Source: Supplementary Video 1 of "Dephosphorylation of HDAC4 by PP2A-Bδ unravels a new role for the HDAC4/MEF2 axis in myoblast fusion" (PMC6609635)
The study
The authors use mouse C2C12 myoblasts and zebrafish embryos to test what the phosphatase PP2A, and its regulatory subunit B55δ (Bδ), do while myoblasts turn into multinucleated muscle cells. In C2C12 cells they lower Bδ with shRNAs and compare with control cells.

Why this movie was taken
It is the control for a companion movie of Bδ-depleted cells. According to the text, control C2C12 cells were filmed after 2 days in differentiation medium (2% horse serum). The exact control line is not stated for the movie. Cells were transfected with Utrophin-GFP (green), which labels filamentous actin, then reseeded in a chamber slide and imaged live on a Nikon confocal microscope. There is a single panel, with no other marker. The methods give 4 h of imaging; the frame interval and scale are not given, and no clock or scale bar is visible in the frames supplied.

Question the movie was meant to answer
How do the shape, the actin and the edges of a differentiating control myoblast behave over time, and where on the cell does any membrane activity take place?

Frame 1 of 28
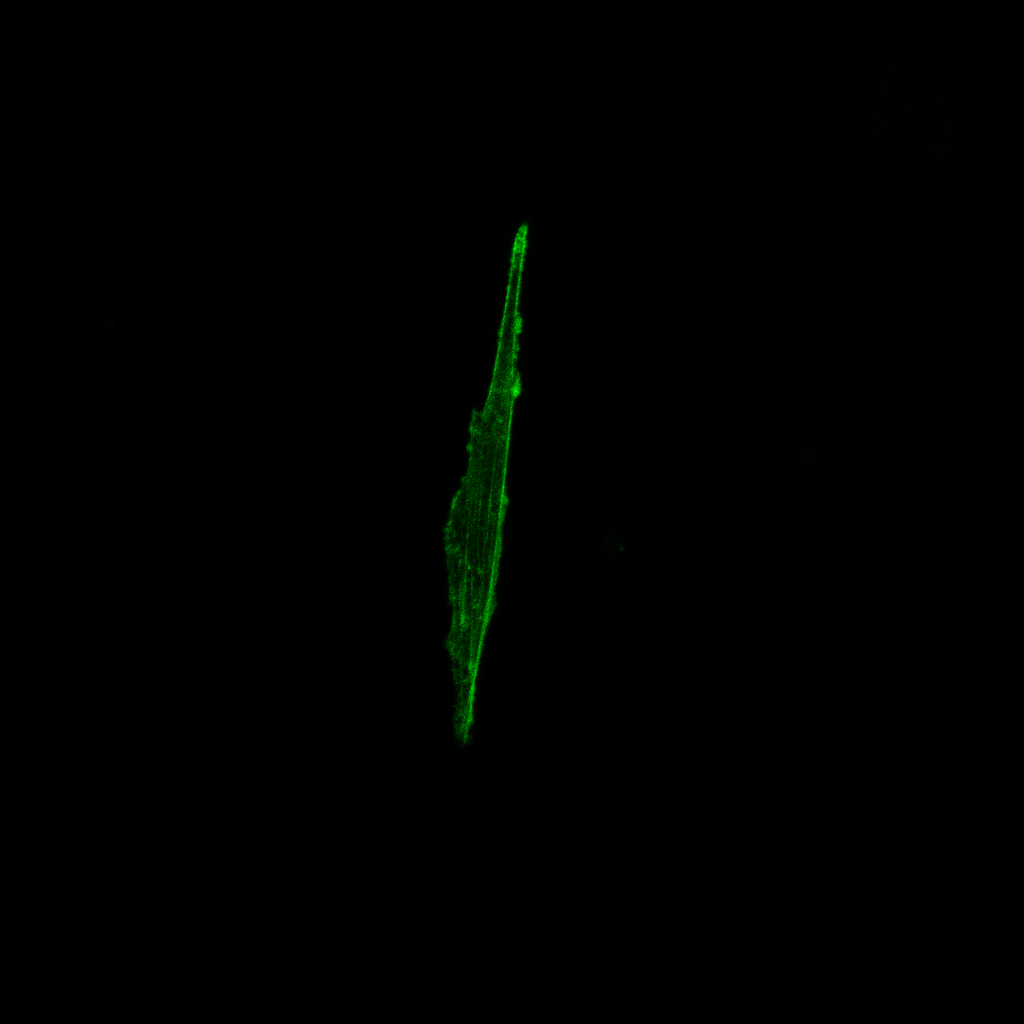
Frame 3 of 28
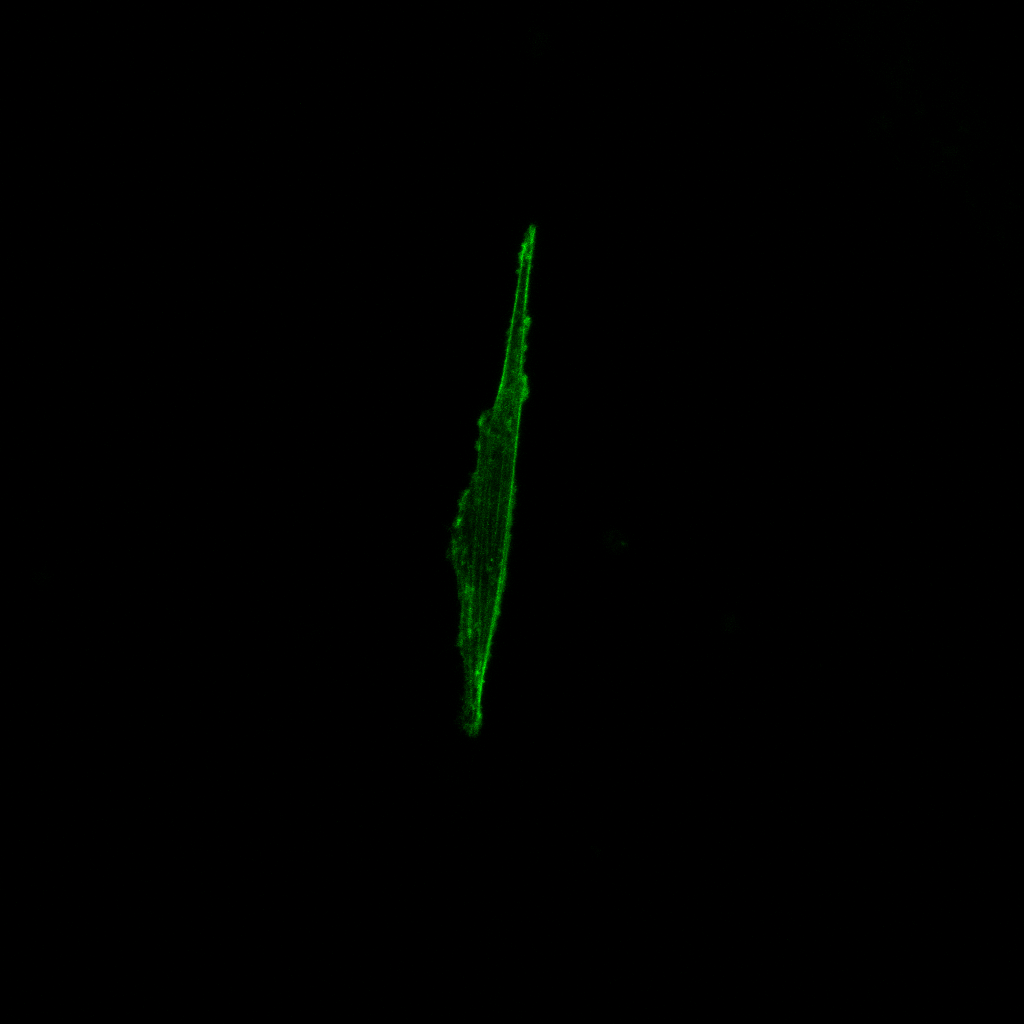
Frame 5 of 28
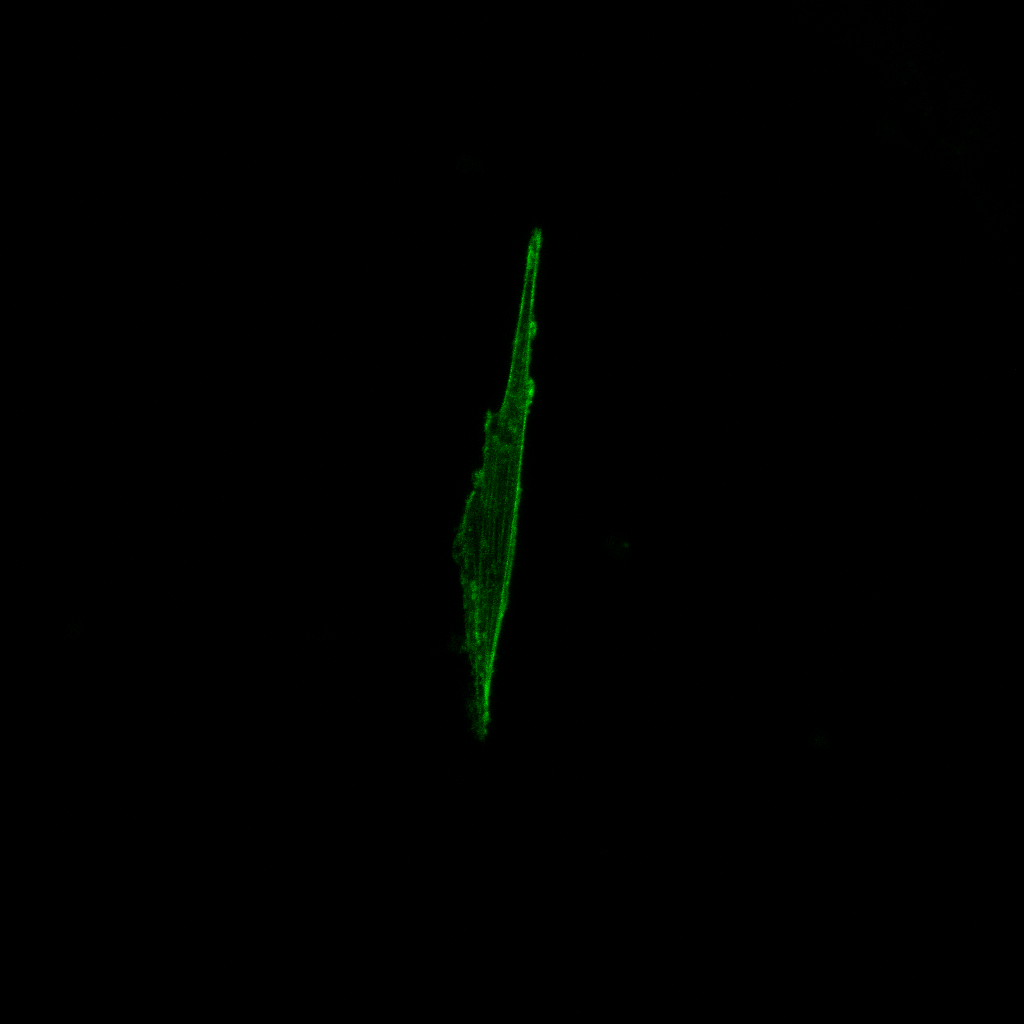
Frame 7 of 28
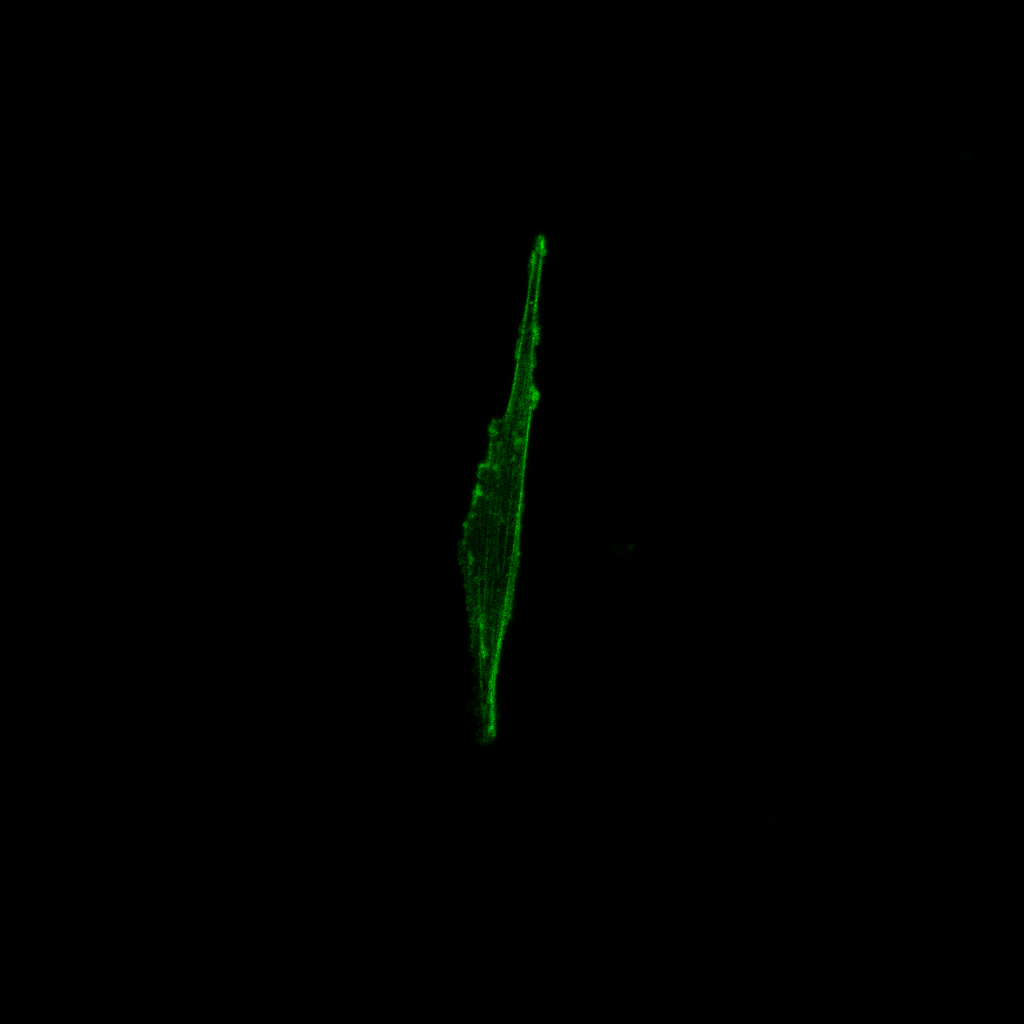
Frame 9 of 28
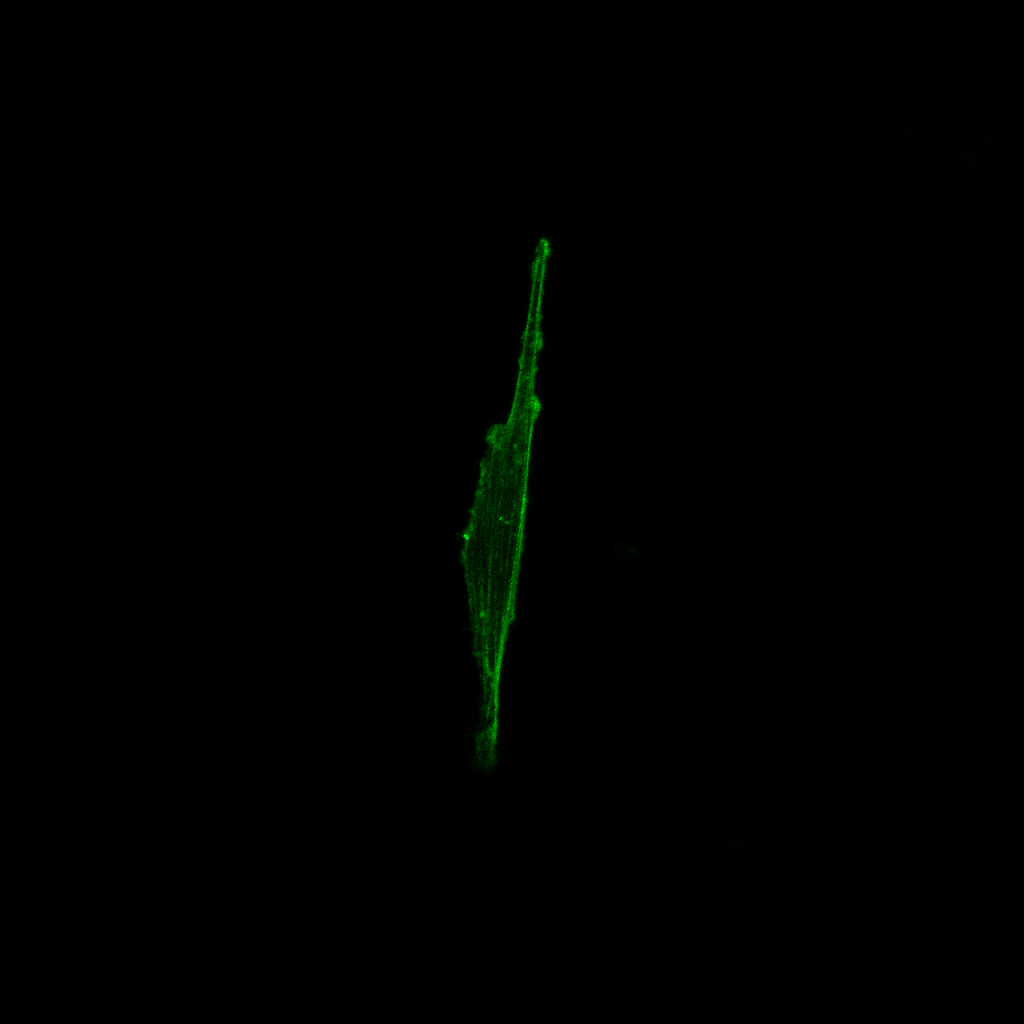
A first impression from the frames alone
Two kinds of recurrent lateral protrusion: one site stays with the substrate, the other travels with the cell. Seen in frames: a bump in frame 1, the dim sideways protrusion of frames 4–6 and the one in frame 14 lie at nearly the same place once the reference spot's drift is removed, although the nearby end has advanced far past them. The arm lobes instead move toward the body, keeping nearly constant spacing from each other. Inference: the arm lobes may be specified by the moving cortex or cables, while the flank site may be specified by an adhesion, matrix patch, leftover membrane or an unlabelled neighbour. Untransfected cells would be invisible here, and contact matters for fusion. The notes report recurrence on the flank but do not separate these reference frames. The body is itself nearly stationary, so body-fixed and substrate-fixed cannot be fully separated.

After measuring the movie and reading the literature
Muscle precursor bulged twice at one side spot
In the one control cell filmed, a small side protrusion faded and later regrew at nearly the same spot, while two lumps on the cell's thin arm moved only as fast as the arm itself was being pulled in; what marks the spot is untested.

What holds this flank site, substrate or cell, is not tested: the cell body is nearly stationary, so both predict the same thing. There is one control cell and one movie.

The cell has a thin arm at the top and a tapering lower end. The first reader proposed that protrusions on the lower flank belong to the substrate whereas lobes on the arm travel with the cell. The positions are largely right. A flank bump sits at rows 644-650 in frames 1-6, is not prominent in 7-12 and returns at 651-657 in 13-14. After drift correction it shifts -1 to +6 pixels, depending on the reference, while the lower end advances 70-77. But this is two episodes, not three, and two smaller episodes on the same flank lie elsewhere, so the site takes 2 of 4. The reference spot is not a secure anchor either.

The contrast mostly dissolves. Two of two arm lobes move 30-38 pixels raw, like the arm's own texture (29-30), so they are carried by a retracting arm. Body texture near the flank site moves only by about the stage drift.

One lead emerged after averaging. A very faint arc appears to leave the flank at the site in all four time groups, and dim signal persists there in frames 7-12. The evidence is mixed. Subsampled, the arc exceeds all 2,564 null placements (0.309 against a maximum of 0.247); sampled fully, it only equals that maximum. Its path was drawn after seeing it, the signal is weak in frames 13-14, and an offset search did not fix its position. Faint signal ahead of the lower end may be soft-focus glow. A retained thin margin is one inference; a dim neighbour, a shape-determined corner and chance remain open. A dim patch lies at the same height farther left.

The paper says only that remodelling is mostly at the tips in Video 1. Figs. 4 and 5 and the supplement text read do not analyse this. The Bδ-depleted movie has no comparable flank. The nearest known result is that cells return to their own footprints; fibroblast tracks are related but lacked filamentous actin, and C2C12 side protrusions can become fixed on fibres. What is left is one site used twice in one cell: an ordinary observation with a weak lead. A membrane dye, transmitted light and fixed beads over many control cells would test it.

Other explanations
1) Edge of an unlabelled or dim neighbour (about 20%). For: dim patch at x 290-390, y 620-660, 0.187 against 0.112 +/- 0.023. Against: no resolved body beside the arc. Untested: no transmitted light.
2) Body-fixed cue at the corner where the body narrows, near a fibre junction about 15 px below in frames 8-14 (about 25%). For: site and body texture move alike. Against: does not explain the arc. Untested.
3) Chance (about 20%). For: only 2 of 4 lower-flank episodes are at the site. A hand estimate for a second one falling within 6 px is 4-11% before correcting for post-hoc selection; not simulated. Against: dim signal persists there in frames 7-12.
4) Artefact. Saturation (0-6 pixels) and fading (1.12 to 0.99) do not explain it, and consecutive complete frames differ; the all-pairs duplicate check did not run. Simple edge halo is unlikely, since upper flank bands at equal distance show about 0.15. Focus change or a local out-of-focus veil is not excluded.
5) Lobes specified by cortex or cables (about 10%): their co-motion with the arm fits, but passive carriage is enough; cause untested.

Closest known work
Nearest: PMC8257581 (passages opened). MDCK cells leave long-lived footprints and turn back toward visited areas. Same: return to a visited place. Different: whole-cell reversals on micropatterns, many cells.
PMC10431708 (passages opened): fibroblasts leave substrate-anchored membrane tracks that serve as adhesion cues. Different: cancer cells use them, and tracks lacked filamentous actin, which counts against reading a Utrophin-GFP arc as such a track.
PMC7374753 (passages opened): elongated cells including C2C12 on suspended fibres make side protrusions that become fixed on neighbouring fibres. Different: external fibres.
PMC4167701 (passages opened): local lamellipodial cycles around filopodial adhesions in fibroblasts. Different: spreading cells, integrin label.
PMC8500716 (listing only): Myo10 filopodia in myoblast fusion.
Left as new: only one flank site used twice in one differentiating C2C12 cell, beside a possible faint arc.

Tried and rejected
Bright spot as sole drift reference: rejected, other landmarks differ. Three recurrences: rejected, two episodes. Same site in Video 2: no comparable geometry. Re-alignment to decide substrate- versus body-fixed arc: speck, halo and dim-cell alignments give similar ridge contrast (0.104, 0.083, 0.102), then the script stopped before the unregistered and tip alignments. An offset search found best arc offsets from -18 to +9 px in y, confounded by the bright protrusion root, so a fixed arc is not proven. The profile script failed part-way and was rerun. All-pairs duplicate test crashed. Myoblast migrasome search found no direct match.

